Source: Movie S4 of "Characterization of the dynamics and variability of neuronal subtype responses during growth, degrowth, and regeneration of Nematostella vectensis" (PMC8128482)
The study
The authors follow identified neuron types in living adult polyps while the animals are fed, starved or regenerating after being cut across the oral-aboral axis, and they test behaviours before and after. In the polyp, the mouth surrounded by tentacles marks the oral end.

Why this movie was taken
It belongs to the feeding assay. One individual had its oral part amputated, was left unfed for 7 days, then was offered live brine shrimp (artemia). This movie shows the same individual as Movie S3, 90 minutes later. No paralytic was used in behavioural tests. Single panel, apparently transmitted light with no fluorescent marker shown; the microscope, the animal's size group and whether it carries the mCherry reporter are not stated for this movie. The file plays for 6 s; the caption gives 100 frames/second, but the real time covered is unclear. No clock or scale bar is visible in the frames supplied.

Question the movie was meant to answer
What is seen inside and outside the animal's body some time after prey was offered, and how does the animal behave?

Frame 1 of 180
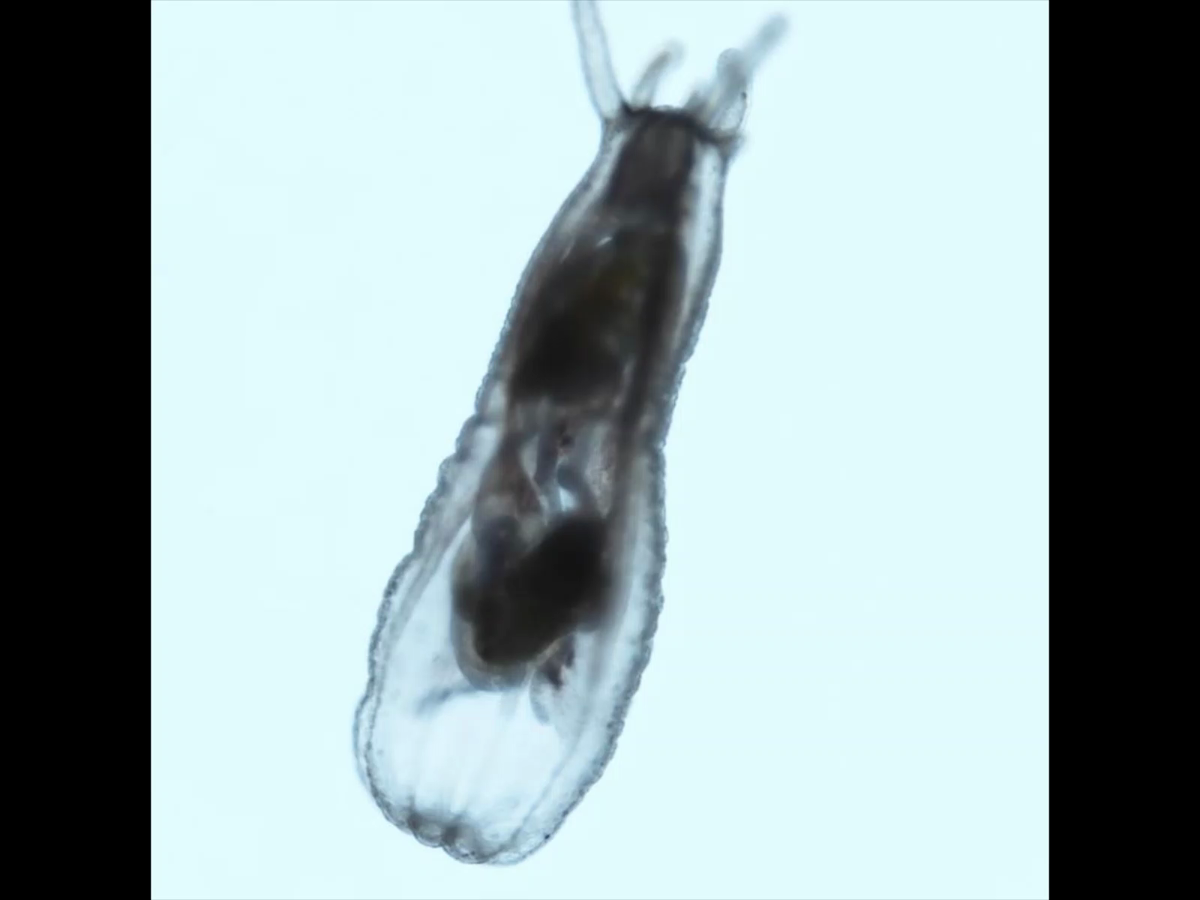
The adult polyp of *Nematostella* is a two-layered tube: an outer ectoderm and an inner gastrodermis enclose a single gut cavity, which opens at the mouth within the tentacle ring. In this species, tentacle stinging cells catch prey, the pharynx swallows it, and the meal then lies against the mesenteries, folds of the inner wall whose edges carry stinging and gland cells (PMC6767649). This individual lost its oral end, went unfed for 7 days, then met live artemia. Movie S3, about 90 minutes earlier, shows artemia seized at the tentacles and disappearing into its mouth, so the meal went in before this movie begins.

The re-formed oral end carries several slender tentacles around a closed-looking mouth, with a dense pharynx below. Two nearly opaque masses lie within the column, one just below the pharynx and one farther aborally, linked by strap-like mesenteries. The oral mass has a faint olive-brown tint resembling artemia in Movie S3, so it probably contains prey. The aboral mass is neutral, like the mesenteries, and paler tissue hugs it; it could be food wrapped in mesentery or mostly folded mesentery, because this polyp's mesenteries were already dark and coiled before the meal. The aboral gut is clear and distended, its wall thin. No prey is visible outside.

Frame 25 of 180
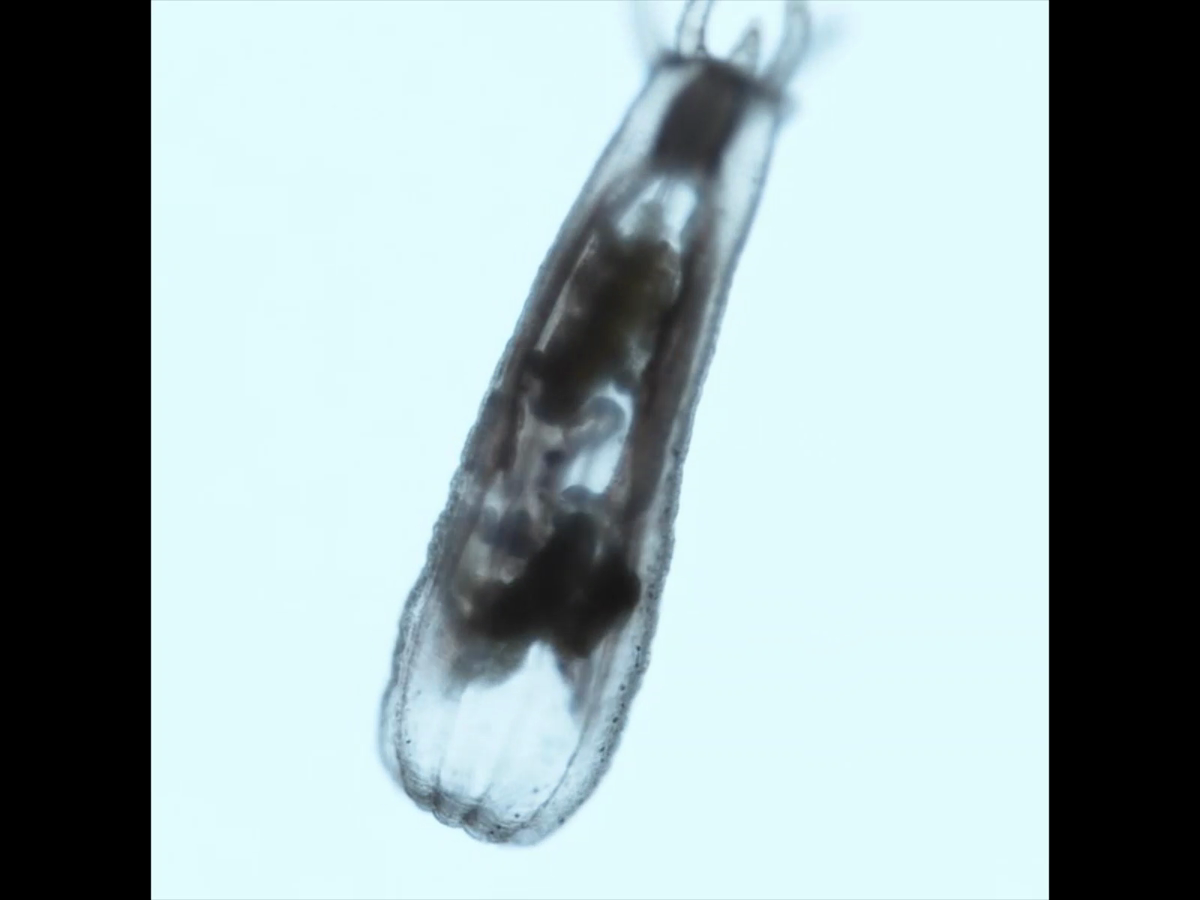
The polyp is actively working its gut around the meal. As the aboral column narrows and the whole body lengthens slightly, the wrinkled wall smooths and the step at mid-column fades, most of this early in the interval. In a fluid-filled gut closed at the mouth, this fits circular muscle of the gastrodermis squeezing while longitudinal mesentery muscles relax. It could be part of a peristaltic wave, but its direction is not clear yet.

Inside, a clear fluid space opens below the pharynx, and the oral mass emerges as an elongated, lobed, greenish-brown body, probably prey with mesentery pressed against it. The aboral mass changes from compact to spread and two-lobed. Between them, looped strands curl and shift repeatedly; these are probably mesenterial filaments, which would bring gland cells into contact with food and stir the fluid. Some of the earlier opacity was therefore overlapping tissue. No prey appears outside, and none is seen being swallowed.

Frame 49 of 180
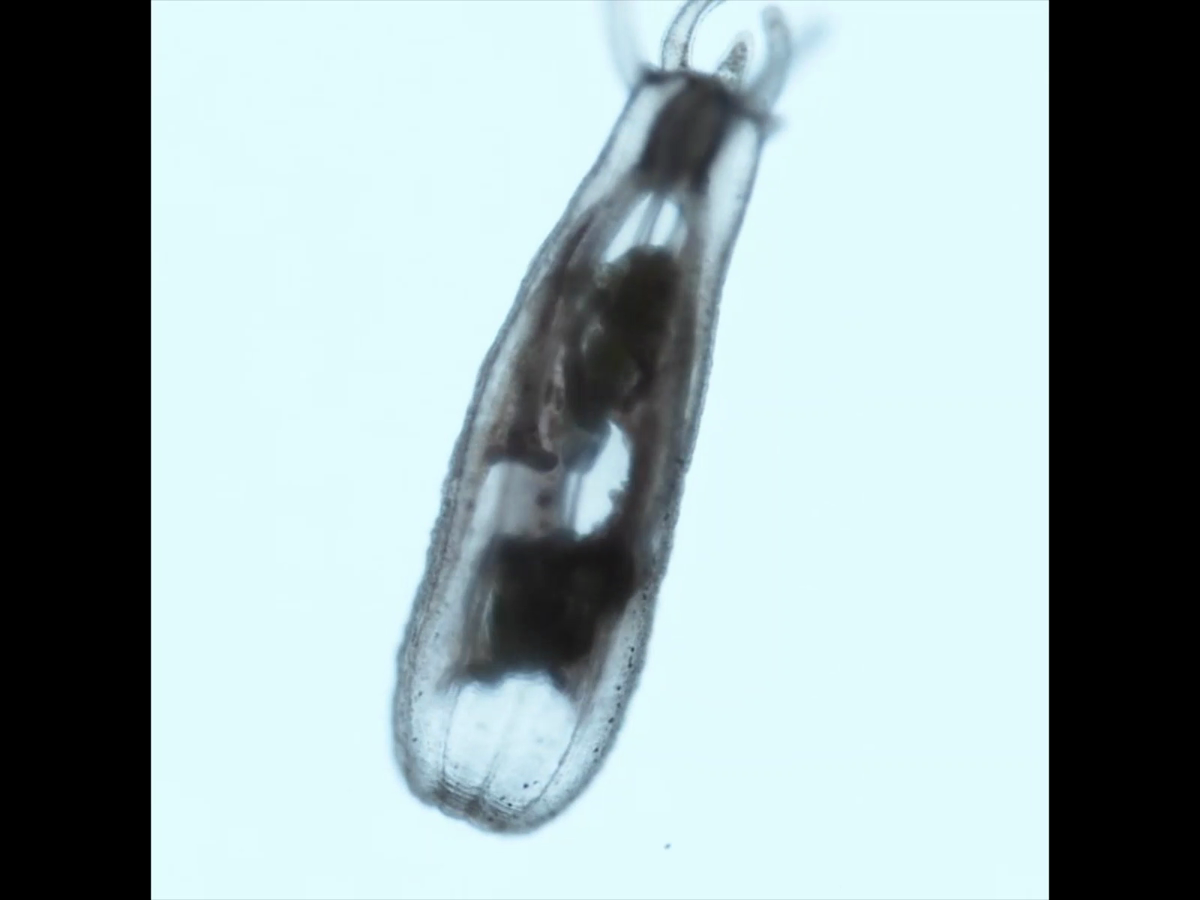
The gut is redistributing its contents rather than moving them steadily along. The column shortens slightly, undoing part of the earlier lengthening, and swells around the oral mass while the aboral column stays slim. Fluid squeezed out of the aboral gut would account for this. The small shoulder in the wall also shifts somewhat toward the mouth before flattening, but that does not establish an orally running wave: peristaltic waves in this species propagate aborally (PMC6825365), and a shortening column could move the shoulder by itself.

The mesenteries rearrange with it. The looped filaments between the two masses first curl, then draw back toward the walls and the oral mass, opening a clear, fluid-filled gap edged by a frilled border, probably a filament margin. The aboral mass gathers from two lobes into a compact block, as expected if mesenteries are folding together, perhaps around food, although rotation or passive squeezing could look the same. Neither mass travels far, and the pharynx stays closed-looking: no swallowing or expulsion is visible.

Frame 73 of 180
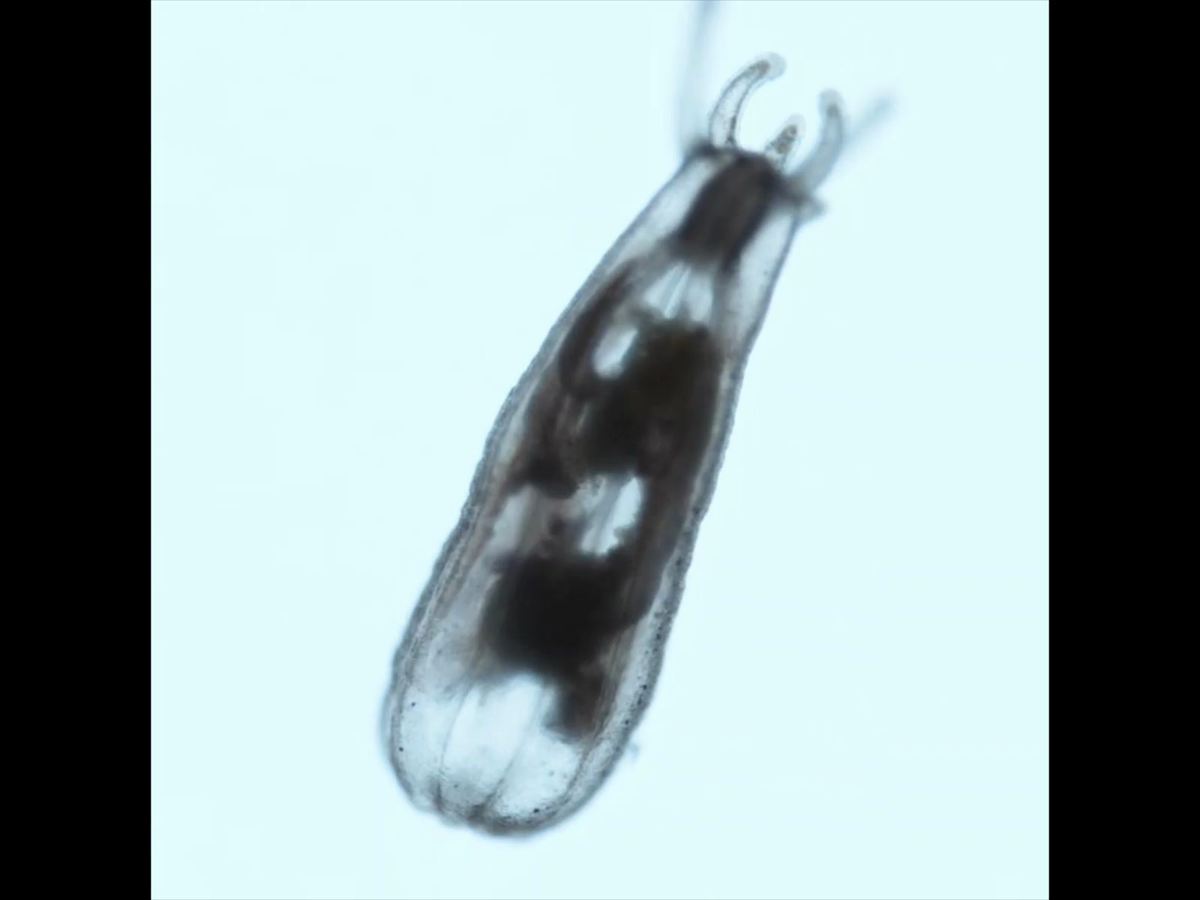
The polyp now shortens, probably by contracting the longitudinal (retractor and parietal) muscles in its mesenteries, the opposite phase from the earlier squeeze. The column shortens by nearly a tenth, gradually at first and then faster at the end, drawing the mouth toward the base. With fluid trapped in the closed gut, the aboral column swells and a shallow waist forms at mid-column. The waist stays too shallow to follow as a travelling ring, so this is better read as fluid shifting within the gut, which would stir the contents, than as a peristaltic wave.

The mesenteries are also moving locally. Beside the oral mass, a strand, probably a mesenterial filament, first appears as a small knob below the pharynx, then curls into a hook and draws out into a long loop, leaving a clear pocket against the mass. Such loops could carry gland cells along the food. The aboral mass sends a dark lobe toward the base along one wall, either shifted food or a moving mesentery. The tentacles capture nothing, and no food is seen leaving the mouth.

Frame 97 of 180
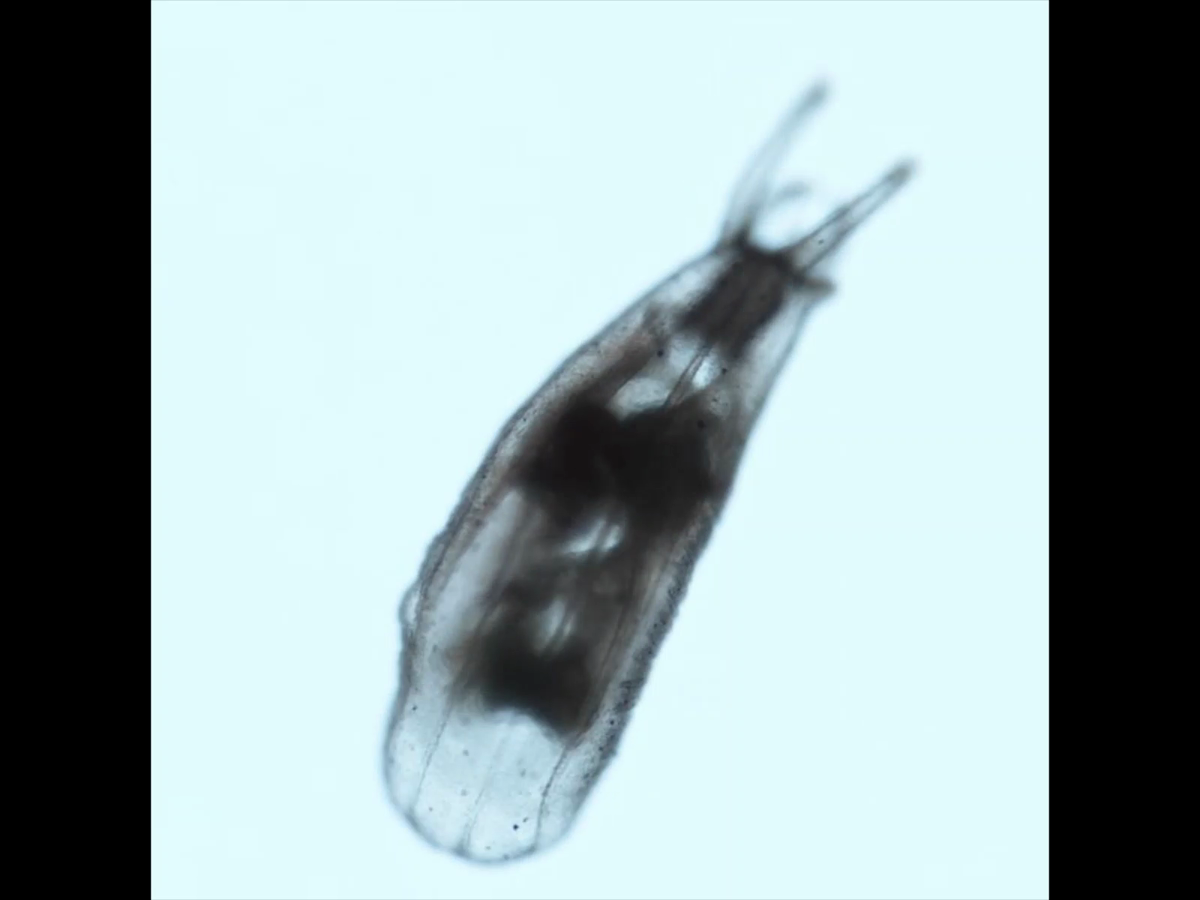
The polyp keeps shortening, by nearly another tenth, mostly in the middle of the interval. It then bends, so one flank bows out while the opposite aboral flank is crumpled. That asymmetry suggests stronger longitudinal (probably parietal) muscle contraction on the crumpled side. Late in the interval the aboral end slims and the column swells around the oral mass, consistent with circular muscle squeezing gut fluid toward the mouth. Bulging has now reversed between the two ends, which favours back-and-forth mixing, although the bend also changes the apparent width.

The elongated oral mass becomes a broad, two-lobed one as tissue along the bowed flank thickens and joins it; this is probably mesentery gathering around food. Beyond it, a looped strand, probably a filament, reaches along the wall to the aboral mass, then merges into a looser meshwork. The aboral mass draws in its basal lobe, suggesting a mobile mesentery or loosely held food. The mouth still looks closed, with no visible swallowing or expulsion.

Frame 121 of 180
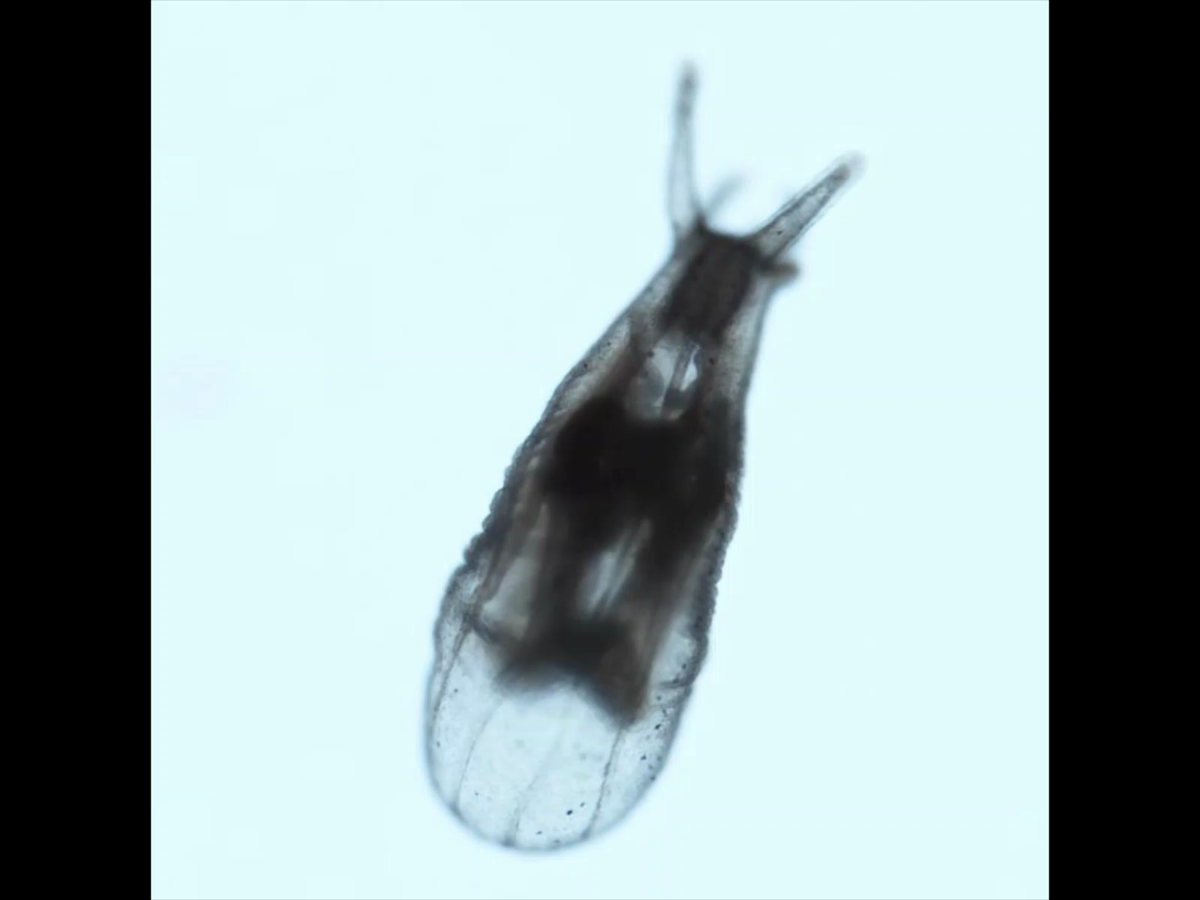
The polyp continues shortening for most of this interval, then re-extends by the last image as its oral half narrows. During shortening, the base briefly puckers between its mesentery attachment lines, as expected if parietal muscles pull there. A transverse fold forms on one flank beside the aboral mass, and by the end the wall is indented on both flanks there. This could be an early circular muscle constriction or buckling of the shortened wall.

In that last step the column slims around the pharynx and oral mass while the aboral end stays a smooth, distended bulb. Circular muscle squeezing gut fluid toward the base would explain both, reversing the last bulge. In another regenerated polyp (Movie S5), a mid-column waist above a clear, swollen aboral end precedes a ring that runs to the base, so a peristaltic wave may be starting here; the shallow indentation alone cannot show it.

The oral mass sends a lobe aborally until it nearly meets the aboral mass, then a gap reopens; shortening, mobile mesentery or overlap could contribute. A curled strand, probably a filament, flexes beside the pharynx. No swallowing or expulsion is visible.

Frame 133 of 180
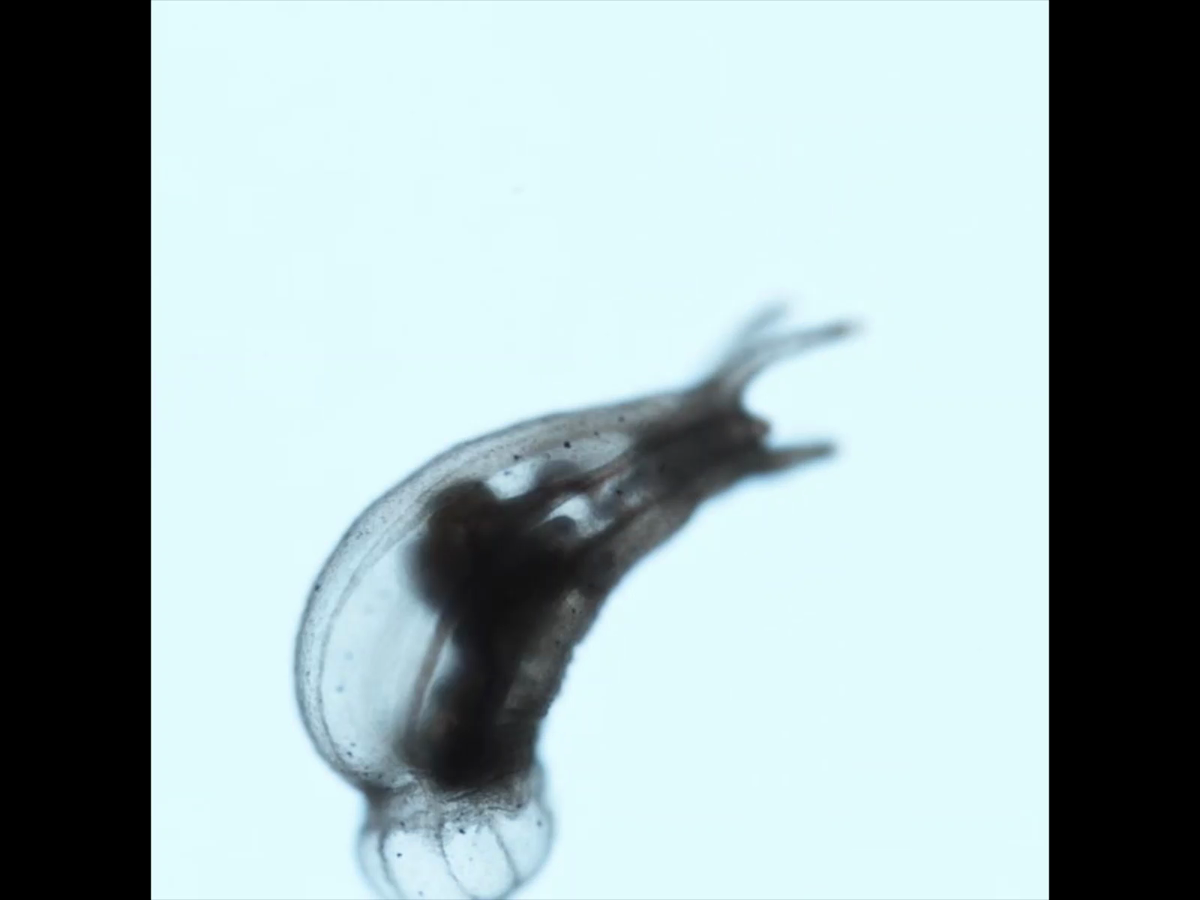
The polyp bends sharply and pinches its gut near the base, mostly in the second half of the interval. The convex flank stretches until its wrinkles vanish, while the concave flank stays crumpled, as expected if longitudinal (probably parietal) muscles shorten on one side only. A deep waist then cuts in from both flanks just aboral to the aboral mass, leaving a small rounded basal bulb. Together with the bulges on either side, this favours a circular muscle constriction over the simple buckling I had left open.

The ring probably pushes fluid from the base into the column, whose convex side now holds a large clear space; the bend also shapes that space. The earlier indentations lay beside the aboral mass, so the constriction may be travelling toward the base, as in a peristaltic wave.

Both food-bearing masses lie nearer the concave wall, with the aboral mass still oral to the ring, probably tethered by mesenteries. No swallowing or expulsion is visible.

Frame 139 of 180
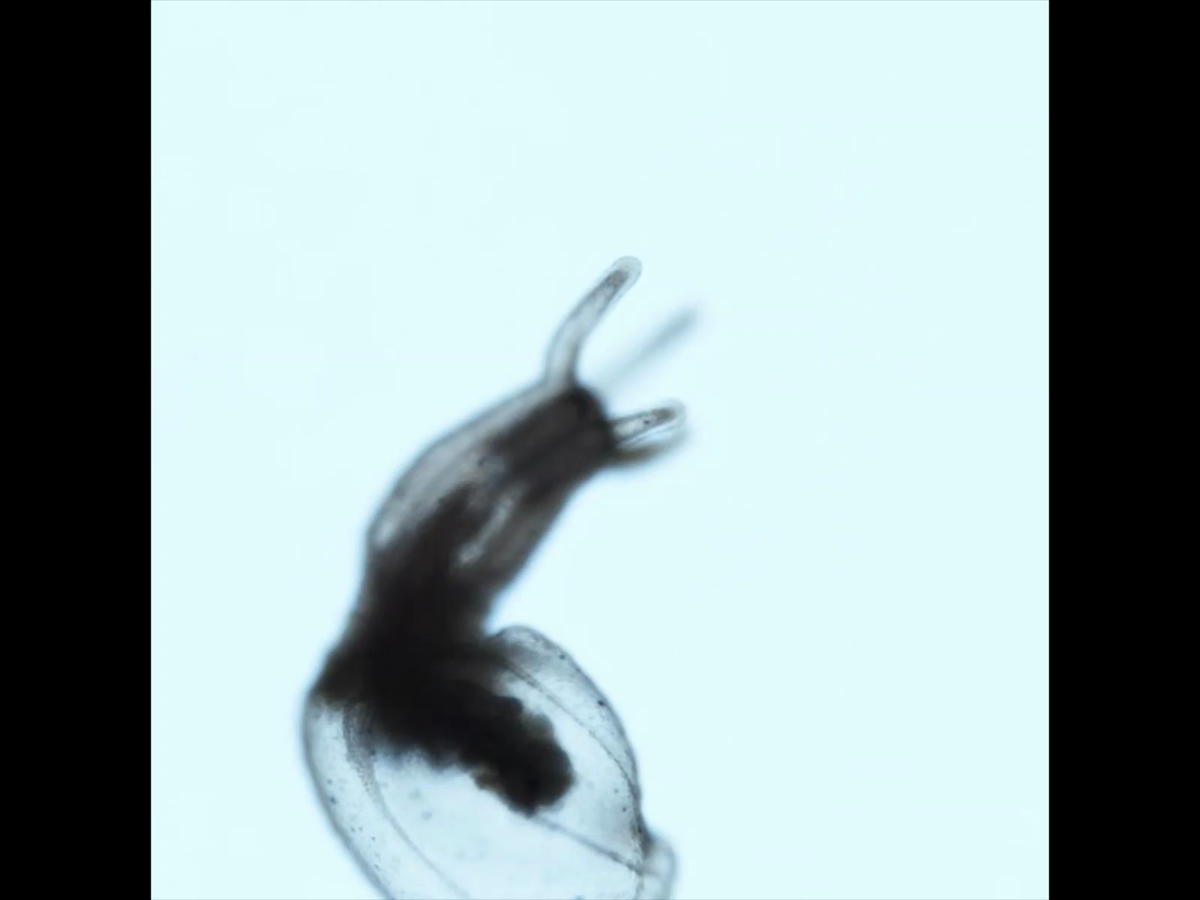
The polyp probably ends one peristaltic wave at its base and begins another at mid-body. The pinched physa (the rounded basal end) now shows only as a small bulb with a notch at the base, partly out of view, while the lower column above it is a broad, thin-walled chamber of clear fluid. Oral to that chamber, the column narrows tightly and kinks at mid-body, a new waist beside the dark material. In another regenerated polyp (Movie S5), rings run to the base, shrink the physa, and are followed by a fresh waist at the mid-body bend as the lower column refills; in other polyps such waves propagate aborally (PMC6825365). Circular muscle probably forms the waist and one-sided longitudinal contraction the kink. Only two successive images cover this change, so neither ring is followed continuously.

The two masses now form one dark tract through the kink, and the aboral part projects into clear fluid with a scalloped edge. That border suggests pleated mesentery, perhaps around food, and its projection suggests it is only partly tethered. The mouth end stays blunt and closed-looking, with no food visible outside.

